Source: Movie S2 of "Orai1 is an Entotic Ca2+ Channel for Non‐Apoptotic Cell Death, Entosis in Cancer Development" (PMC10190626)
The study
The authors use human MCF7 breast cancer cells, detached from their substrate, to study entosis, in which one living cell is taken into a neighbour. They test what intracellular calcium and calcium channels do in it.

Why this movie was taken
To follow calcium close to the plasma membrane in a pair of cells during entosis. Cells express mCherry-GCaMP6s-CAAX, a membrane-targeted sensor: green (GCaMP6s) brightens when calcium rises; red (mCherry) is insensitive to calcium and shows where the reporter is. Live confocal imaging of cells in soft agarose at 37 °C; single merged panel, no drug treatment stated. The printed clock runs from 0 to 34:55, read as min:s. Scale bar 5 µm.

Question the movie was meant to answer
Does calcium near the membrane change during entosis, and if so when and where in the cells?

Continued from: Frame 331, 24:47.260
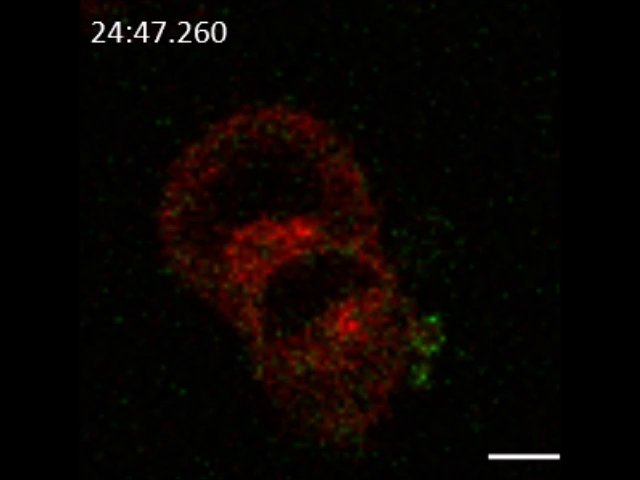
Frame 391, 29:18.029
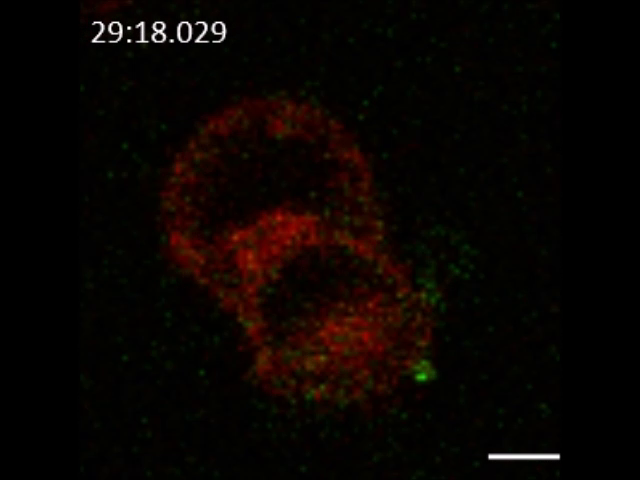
The neighbour cycles its free rear in and out, ending shorter, and some of its blebs carry more GCaMP6s than the rest of the cell. A patch sits at the rear tip from 24:47 to about 25:30, and at 26:22 a ring about 3 µm wide lights up in the rear lobe, then fades within one sample. mCherry is present in these bulges, so they are reporter-bearing parts of the neighbour, and their brief local signal probably reports calcium, as in expanding blebs elsewhere; folded membrane could add to it. The cell body shows no rise.

The narrow end blunts into a lobe by 26:08, draws in by about 2 µm by 27:43, pushes out again by 28:23, then rounds up, leaving the rear about 1.5 µm shorter by 29:18. Its flank swells by 1-2 µm as the rear last withdraws, and its nuclear region becomes taller and rounder in the cup. Rear actomyosin contraction probably displaces cytoplasm sideways, though rotation still fits.

The round cell is near baseline in every 14 s sample, so its silence is now 7 min long. The contact holds its depth, so engulfment pauses too.

Of the two GCaMP6s clusters, only the lower persists, low in mCherry; the upper fades by 25:14 and a flank bulge with both signals recurs near 27:02 and 28:10.

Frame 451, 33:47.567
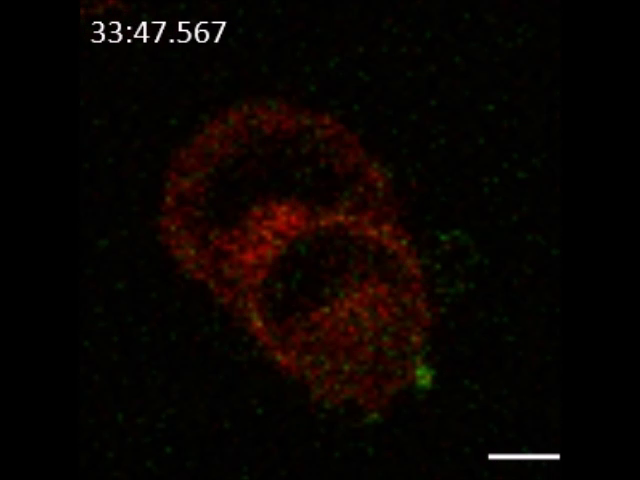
The neighbour settles deeper into the round cell, and an eleventh calcium transient shows the engulfer's lip around it. At 30:25, about 8 min after the last spike, GCaMP6s rises weakly for one sample, by about a fifth of the first spikes, along the round cell's periphery, contact face and thin limbs on both sides of the neighbour's nuclear end. mCherry does not rise with it. The lit limbs reach roughly 5-6 µm past the deepest contact, so the smooth mCherry rim there includes the engulfer's lip. Every other sample is near baseline: the oscillator still works, but fires rarely.

The contact moves about 1 µm farther in, mostly from 30:00 to 32:00, the notch between the cells shallows, and the round cell's dark interior is squeezed to about 11 by 5 µm. This starts near the spike, but the advance before 20:00 had none, so a causal link is unsupported. Slow actomyosin-driven invasion fits, with rotation possibly contributing.

The neighbour's rear retracts and extends by 1-2 µm while its reporter pool spreads behind the nucleus. A GCaMP6s body 2-3 µm wide with some mCherry sits on its shoulder from 29:31, persists past 31:32, fades after 32:13 and is gone by 32:53; brief patches light its rear at 29:58 and 30:52. Calcium-rich blebs are probable. The lower spot stays at the flank.

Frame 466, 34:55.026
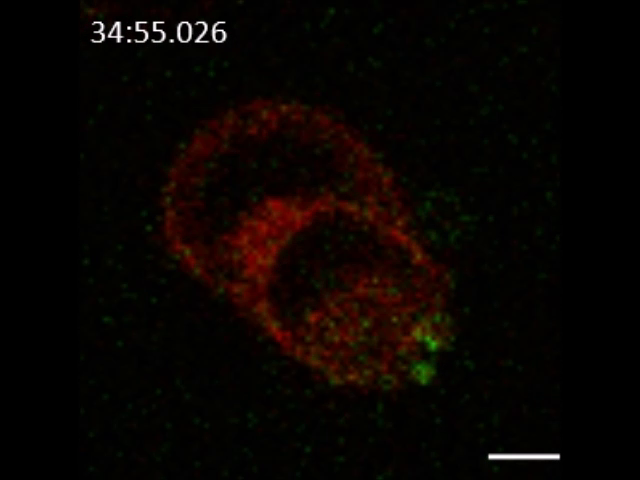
The neighbour pulls in its free rear by about 1 µm within 14 s, by 34:01, and by up to 2 µm within the next half minute, then stays shorter and rounder while its flank swells by about 1-1.5 µm from 34:28. Rear cortical contraction pushing cytoplasm sideways would explain this order; rotation still could too.

As the rear withdraws, a GCaMP6s body 2-3 µm wide appears on the flank above the persistent spot. It lasts to the end, at times ring-like, with some mCherry. This suggests reporter-bearing membrane, probably a neighbour bleb holding more calcium than the cell body, although drift into focus is possible. GCaMP6s in the rear cytoplasm is too weak and speckled to call a cell-wide rise.

The round cell shows no spike in any 14 s sample, and has been quiet since 30:25, so for 4.5 min, far beyond its early gaps of 80-150 s. The deeper contact holds, with mCherry running along both sides of the neighbour and almost no notch left, yet the neighbour's rear remains outside. The film ends with engulfment well advanced but incomplete, and with an engulfer that spiked often while the contact was static and rarely once it began to deepen.

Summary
Two detached MCF7 cells press together, and the round cell slowly engulfs its neighbour, incompletely by 34:55. In other studies, RhoA-ROCK-driven contraction powers the invading cell; myosin was not imaged here.

The round cell fires eleven brief calcium transients. GCaMP6s brightens around its periphery, contact face and lip at 0:27, 2:02, 3:50, 5:11, 7:00, 8:48, 11:16, 13:04, 20:57, 22:18 and 30:25; those at 3:50 and 30:25 are weak. Most clear within one 14 s sample. Steady mCherry rules out more sensor as the cause. The first eight are about 80-150 s apart; then come pauses of about 8 min, two spikes 81 s apart, another 8 min pause, one spike and 4.5 min of quiet. Every sample was read, so the slowing is real unless spikes much shorter than 14 s were missed. ER release with refilling is probable; periodic channel entry also fits.

Up to about 16:00 the contact shows no net inward advance. It then advances about 2 µm by 20:00 and about 1 µm more after 30:00. The calcium-lit lip reaches about 1-2 µm past the deepest contact through 13:04, 4-5 µm at 20:57-22:18 and roughly 5-6 µm at 30:25. The round cell's dark interior flattens while the neighbour keeps its 12-13 µm length. Rotation could contribute, but lip growth on both sides favours real engulfment. The neighbour shows no cell-wide calcium rise while its rear and flank bleb and retract.

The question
Yes, for the engulfing cell. Calcium near the membrane rises repeatedly and briefly, often while the contact is static and rarely once it deepens. It rises around the whole periphery and into the cytoplasm at the contact, so it is not confined to the contact; 14 s sampling cannot show where it begins. Clear examples are 0:27, 7:00 and 22:18, against low frames such as 0:41 and 22:05. The neighbour's only rises are local, in probable blebs at its rear and flank (26:22, 29:58, 34:55). The separate film listed for the invading cell shows one reporter-bearing cell with transients strongest at one end, so this two-cell film is the engulfing-cell one. No transient is tied to an engulfment step, and one untreated pair cannot show whether calcium drives entosis.

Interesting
1. Most of the visible engulfment happens while the engulfer is calcium-silent: the contact advances about 2 µm between 16:00 and 20:00, inside an 8 min pause. Engulfer spikes may therefore not power each step; they could tune cortical stiffness beforehand, or fall off as contact grows. Confidence is high for the timing, low for any link. Test by following spike rate and lip length in many pairs, and by blocking Orai1 or chelating calcium in the engulfer alone.

2. The neighbour's rear and flank bulges sometimes carry more GCaMP6s than its body, most clearly at 26:22. Expanding blebs in colorectal cancer cells have raised calcium supplied by STIM-Orai1 (PMC7817837), and invading entotic cells bleb early in invasion (PMC4091095). Confidence is moderate that these are blebs, low to moderate that calcium is high. The small persistent flank spot, low in mCherry, is less certain; autofluorescence or unequal loss of mCherry could mislead. Test with z-stacks, calcium-insensitive GFP-CAAX and Orai1 loss in the invader.

3. The calcium transients stay private to the round cell despite growing contact. This could mean weak gap-junction coupling or different excitability. Confidence is high for the pattern, low for the cause. Test with dye transfer, IP3-receptor or store-operated-entry blockers, and faster imaging of many pairs.

